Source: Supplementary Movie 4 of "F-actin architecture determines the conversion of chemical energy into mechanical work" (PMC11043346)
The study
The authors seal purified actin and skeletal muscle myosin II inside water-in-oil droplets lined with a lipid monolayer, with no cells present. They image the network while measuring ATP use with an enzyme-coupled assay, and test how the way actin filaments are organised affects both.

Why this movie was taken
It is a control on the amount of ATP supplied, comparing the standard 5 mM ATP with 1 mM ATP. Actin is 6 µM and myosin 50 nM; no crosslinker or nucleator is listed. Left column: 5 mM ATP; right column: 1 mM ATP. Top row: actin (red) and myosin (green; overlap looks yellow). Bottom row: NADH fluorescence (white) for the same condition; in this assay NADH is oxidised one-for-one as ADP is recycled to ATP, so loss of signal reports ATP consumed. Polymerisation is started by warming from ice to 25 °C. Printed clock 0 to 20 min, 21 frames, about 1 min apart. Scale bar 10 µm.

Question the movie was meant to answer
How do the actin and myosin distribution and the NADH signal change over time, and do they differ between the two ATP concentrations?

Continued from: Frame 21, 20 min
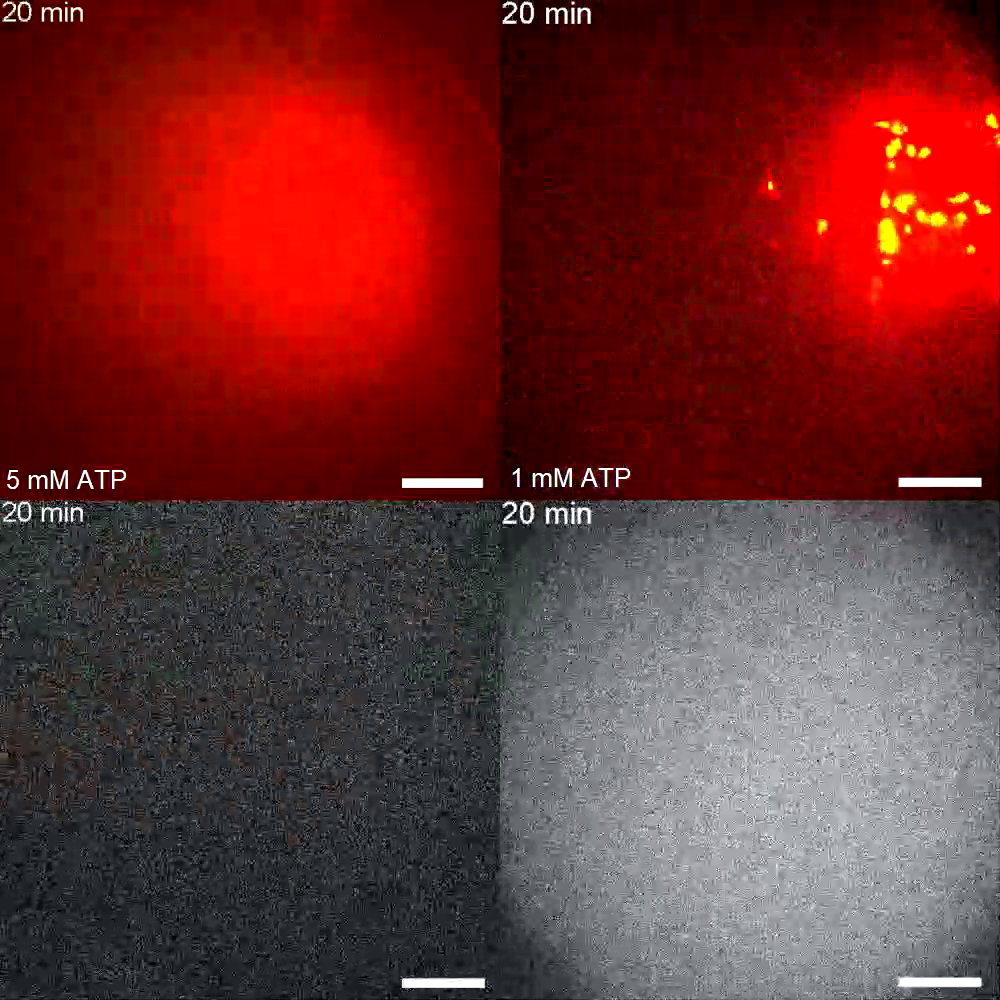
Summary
This cell-free system contracts because bipolar myosin II filaments bind growing actin filaments, hydrolyse ATP and pull, while coupled enzymes recycle ADP and oxidise NADH. At 0 min, most actin is dispersed and myosin already sits in sparse foci. At 5 mM ATP, actin gathers early into a cloud about 40 µm across by 3 min and 35 µm by 6 min, then compacts slowly to about 32 µm by 12 min and holds. NADH falls clearly by 6 min and reaches a dim floor by about 14 min. At 1 mM ATP, myosin clusters joined by actin haze draw inward together from 2 to 3 min and span about 50 µm at 6 min. They condense into one body just under 40 µm long by 9 min, which keeps shrinking while it moves toward one side of the droplet and turns. Foci keep their order as they converge, which suggests that actin links them. Travel nearly stops by 20 min, but shortening continues at about 2% per minute. NADH there drops below display saturation by 14 to 15 min and dims further by 20 min.

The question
The movie answers this partly. Both ATP levels support actin condensation and NADH loss, so 1 mM ATP does not prevent contraction (0, 6 and 12 min). The distributions do differ: a smooth cloud with few visible myosin foci, stationary after about 12 min, at 5 mM, against a network with many persistent foci that moves off-centre at 1 mM (9 to 20 min). Visible NADH loss starts earlier at 5 mM and goes further (6, 12 and 15 min). In the study's other movies, droplets with standard conditions and 50 nM myosin also lose NADH to a floor within about 8 to 12 min, so the 5 mM course is typical. The 1 mM loss exceeds that in actin-only or blebbistatin-treated droplets, but resembles droplets with a quarter of the myosin. However, there is one droplet per condition here, focus differs, NADH is clipped early, and the 1 mM network reaches the edge of view by about 13 min. The movie therefore cannot show that ATP concentration causes these differences, or give comparable consumption rates.

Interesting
First, ATP use may outlast shortening. At 5 mM, NADH falls strongly from 6 to 12 min while the cloud compacts by only about 3 µm, so heads may cycle against a resisting network. The study's protein-free droplet keeps a saturated NADH centre for 20 min, and blebbistatin-treated droplets dim only slightly, so bleaching cannot explain the fall. Confidence is moderate; unsaturated NADH imaging beside three-dimensional actin imaging would test it.

Second, the 1 mM network crosses toward the droplet boundary while the droplet's NADH outline shows no matching shift. In extract droplets, boundary attachments or actomyosin bridges pull contracting networks or clusters to the edge (PMC7173961, PMC7295813), and this may be similar, though flow or settling could also move it. Confidence is low to moderate; three-dimensional imaging, tracer beads and a less adhesive lipid lining would separate these.

Third, myosin foci stay discrete only at 1 mM in this movie, but not only there in the study: a phalloidin-treated droplet also keeps many discrete foci and loses NADH slowly. Filament turnover, rather than head saturation, might therefore set the pattern, and ATP could alter it by binding magnesium. Sliding itself may differ modestly, since one motility assay was half-maximal near 0.3 mM ATP (PMC4995457). Focus or pre-formed aggregates could equally explain it. Confidence is low; matching free magnesium and ionic strength across many droplets imaged in z-stacks would test it.

